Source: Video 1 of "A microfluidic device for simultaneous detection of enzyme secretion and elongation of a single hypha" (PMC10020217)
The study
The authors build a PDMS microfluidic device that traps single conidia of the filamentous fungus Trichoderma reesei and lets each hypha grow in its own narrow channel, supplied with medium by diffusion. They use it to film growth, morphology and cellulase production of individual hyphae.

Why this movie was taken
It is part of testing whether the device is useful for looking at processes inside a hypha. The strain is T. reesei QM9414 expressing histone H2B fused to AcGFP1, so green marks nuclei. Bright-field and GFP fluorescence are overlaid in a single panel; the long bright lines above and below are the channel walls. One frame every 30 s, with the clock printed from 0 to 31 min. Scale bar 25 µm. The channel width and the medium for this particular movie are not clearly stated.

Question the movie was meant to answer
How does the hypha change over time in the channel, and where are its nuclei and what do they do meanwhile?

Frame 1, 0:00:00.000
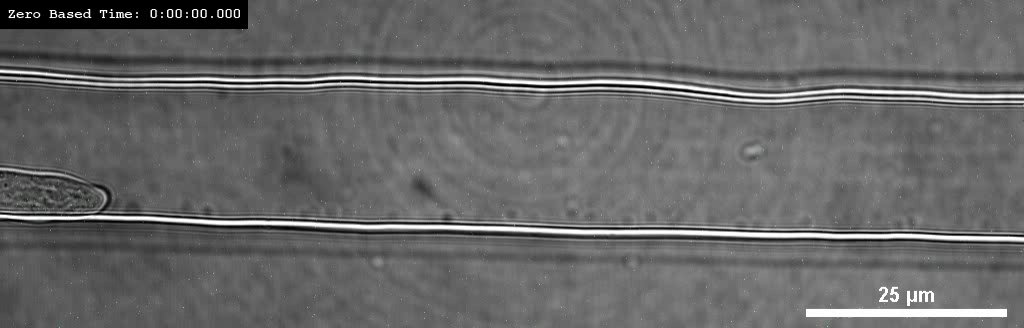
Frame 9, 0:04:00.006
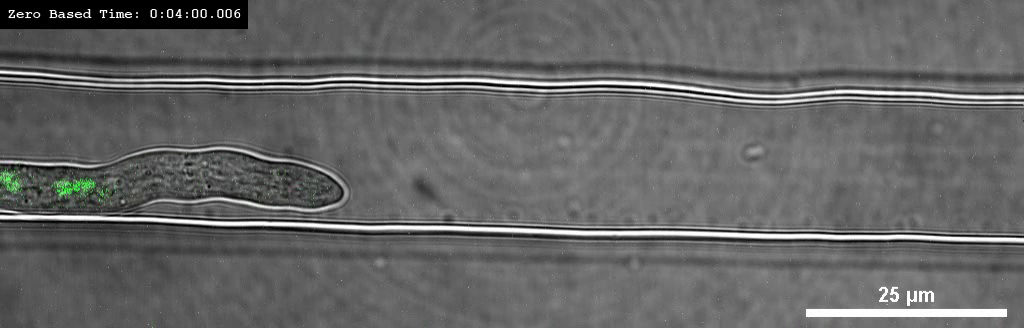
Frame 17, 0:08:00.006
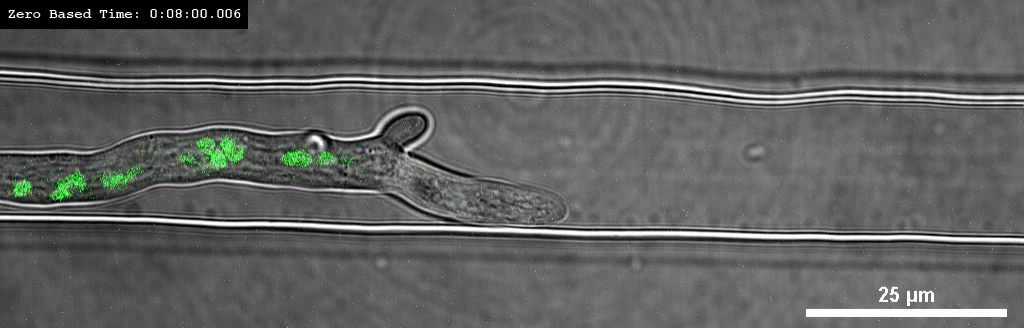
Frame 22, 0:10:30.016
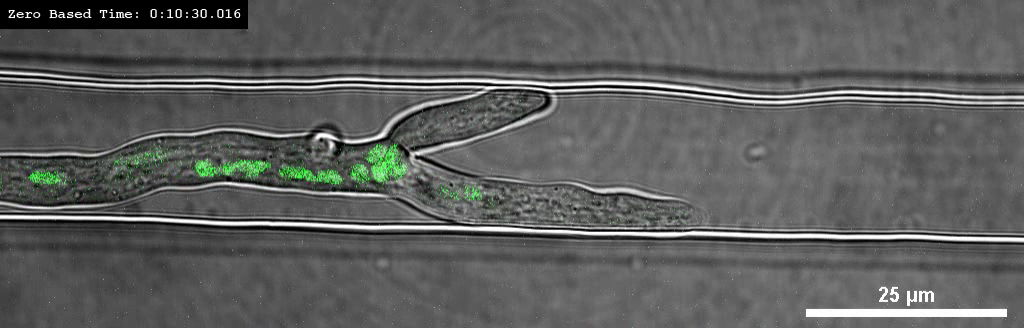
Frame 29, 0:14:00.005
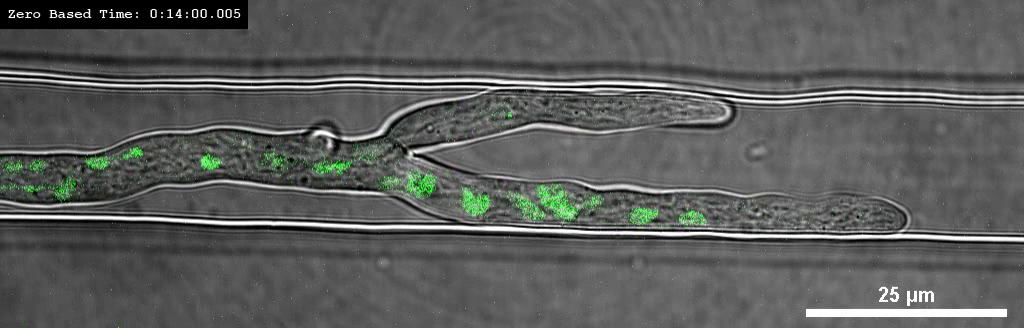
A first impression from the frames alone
First turn and first branch coincide with the apex meeting a pre-existing particle. A dark particle lies in mid-channel from frame 1, ahead of the hypha. At 5:00 the apex is directly against it. By 6:00 the tip has turned toward the channel wall as a slightly narrower segment at a different focus, leaving a shoulder. That shoulder, about 4-5 µm short of the particle, becomes the first branch by 7:30. The dark patch later seen just past the fork is at the particle's original place, so the hypha probably grew over or under it. My notes treated the turn as a spontaneous shift of the secretory site. Contact that split or displaced the Spitzenkörper, leaving part to re-form at the shoulder, is a better-supported alternative. It remains inference, because the particle's height in the channel is unknown.

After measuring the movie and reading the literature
Fungal tip turns and forks beside a speck
In one event, a growing fungal filament bends just as it reaches a fixed speck in its channel and the corner left behind sprouts a branch about two minutes later; but in the same movie four other bends gave no branch and the other fork had no speck, so nothing shows that the speck caused the fork.

A fungal hypha turned and forked beside a speck in its channel. Whether the speck caused it cannot be tested here: there is no z-stack, no Spitzenkörper marker and only one encounter. The within-movie controls speak against a simple causal reading.

The speck is real: a blurred, elongated dark patch of about 8 µm2, fixed relative to the device from the first frame. The hypha came straight at it at about 7.5 µm/min. At 5:00 the visible tip was still about 1.7 µm short, but its upper flank was already skewed. Thirty seconds later the tip had swung about 25° toward the wall at a different focus, leaving a shoulder. The shoulder bulged by 6:30-7:00 and was a knob at 7:30. A dark patch inside the fork stays at the speck's position, allowing for drift, to the end. The coincidence is confirmed. It is not the first turn, and contact is not seen directly.

Was there contact? The channel is 7.0 µm high, matched to the largest hyphae, and this hypha is about 6 µm wide, so an object inside the lumen would probably have been touched. But the speck is out of focus and never moved, so it could lie in the wall material.

Did contact cause the branch? Of five bends counted by eye, one branched at the bend. Tips met evident solids three times, two walls and another hypha, and none branched there in view. Of two forks, one had a speck. The speckless fork appeared about 18 µm behind its tip, about where the first bud was a clear knob. That favours ordinary subapical branching, perhaps placed at the corner left by the turn, although the shoulder itself formed at the apex. Any slowing near the speck is within tracking error.

The kind of event is known. In the nearest paper, Neurospora tips follow obstacles met at shallow angles and split about two minutes after frontal collision, as the Spitzenkörper dissolves. Collision-induced branching behind the tip is described in Pycnoporus, and touch reorientation in Candida. What is left as new is the species and a non-blocking particle, once. The source paper prints this event in Fig. S3A but discusses only growth and nuclei. Its Fig. 2E shows another branch opposite wall debris, unremarked; Fig. 2F shows forks without obvious particles. The other movies cannot test it.

Verdict: a real coincidence, n = 1. Contact may have contributed to the turn (50%) and is unlikely to have been needed for the branch (25%).

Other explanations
1. Collision-induced ('hit & split') apical branching. FOR: in Neurospora, bulges of about 2.3 µm become branches about 2 min after frontal contact, close to the 2-2.5 min here, and apical extension is not delayed; the shoulder formed at the apex itself. AGAINST: that process needs a blocking, near-frontal wall and gives a T; here one tip continued almost without pause and the other arm lagged. About 20%.
2. Coincidence: a spontaneous turn and a normal branch next to a harmless speck. FOR: an unprovoked turn in frames 1-4; a broad dark smudge at x~290 passed in frames 7-8 with no branch; a second fork with no speck; forks in a channel without obvious particles in Fig. 2F. AGAINST: tight match in time and place; the debris-opposite branch in Fig. 2E. About 50% for the branch, 40% for the turn.
3. Wall sensing or alignment. FOR: the turn brings the tip to the lower wall. AGAINST: the turn starts before the wall is reached. About 10% for the turn.
4. Particle outside the channel, so no contact. About 35%, overlapping rival 2.
5. Artefact of splicing or drift: rejected; reference-spot drift is 0-7 px over the movie.

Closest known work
Nearest: PMC6613077 (opened): Neurospora in microchannels; acute contact shifts the Spitzenkörper and the hypha follows the obstacle; contact above 35° dissolves it and the apex splits about 2 min later (n=37); it includes a split around an obstacle slightly larger than the hypha and one-sided lateral branching at a corner. Same: contact, turning, branching within about 2 min. Differs: species, engineered walls, labelled Spitzenkörper.
PMC12109565 (opened): names collision-induced branching a general subroutine; Pycnoporus branches several diameters behind the tip, closer to what is seen here.
PMC4371639 (opened): Candida tips reorient on obstacles and the Spitzenkörper moves toward contact; no branch link in the passages read.
PMC4632079 (opened): parent Neurospora device; branching in wide channels, no obstacle analysis found.
PMC12069525 (opened): T. reesei tip growth; no contact branching in the passages read.
PMC10964749 (abstract only): mycorrhizal hyphae confronted with obstacles.
Left as new: only the species and a non-blocking particle, in one unreplicated event.

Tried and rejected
Automatic tip segmentation by difference from frame 1 failed where wall drift was picked up; only frames 8-12 are usable. Gradient-based tracking underestimates defocused tips (frames 2, 14, 22, 23, 28), so the dip at frame 11 is not claimed as a stall. Kymograph thresholding failed after frame 8 through drift; by eye the track is continuous. Counting other channel defects gave mostly diffraction texture, so no chance-coincidence probability is claimed. Script error in a check. A search for branching on the convex side of bent hyphae returned nothing relevant.
Against my reading of contact: skewing seen before visible contact; particle never moved. Internal controls, by eye: frames 1-4 turn, no particle, no branch; shoulder on the main hypha in frames 18-22, no branch in view; upper branch meeting the upper wall in frames 20-24, no branch; upper branch turning beside the second branch in frames 34-37, shoulder, no branch through frame 63. Against my reading of an ordinary branch: the shoulder was made at the apex, and the place and timing match the particle. Also seen: a bright bead at the upper edge of the main hypha from frame 17, about 10 µm behind the fork, away from the particle; possibly an aborted outgrowth or debris.

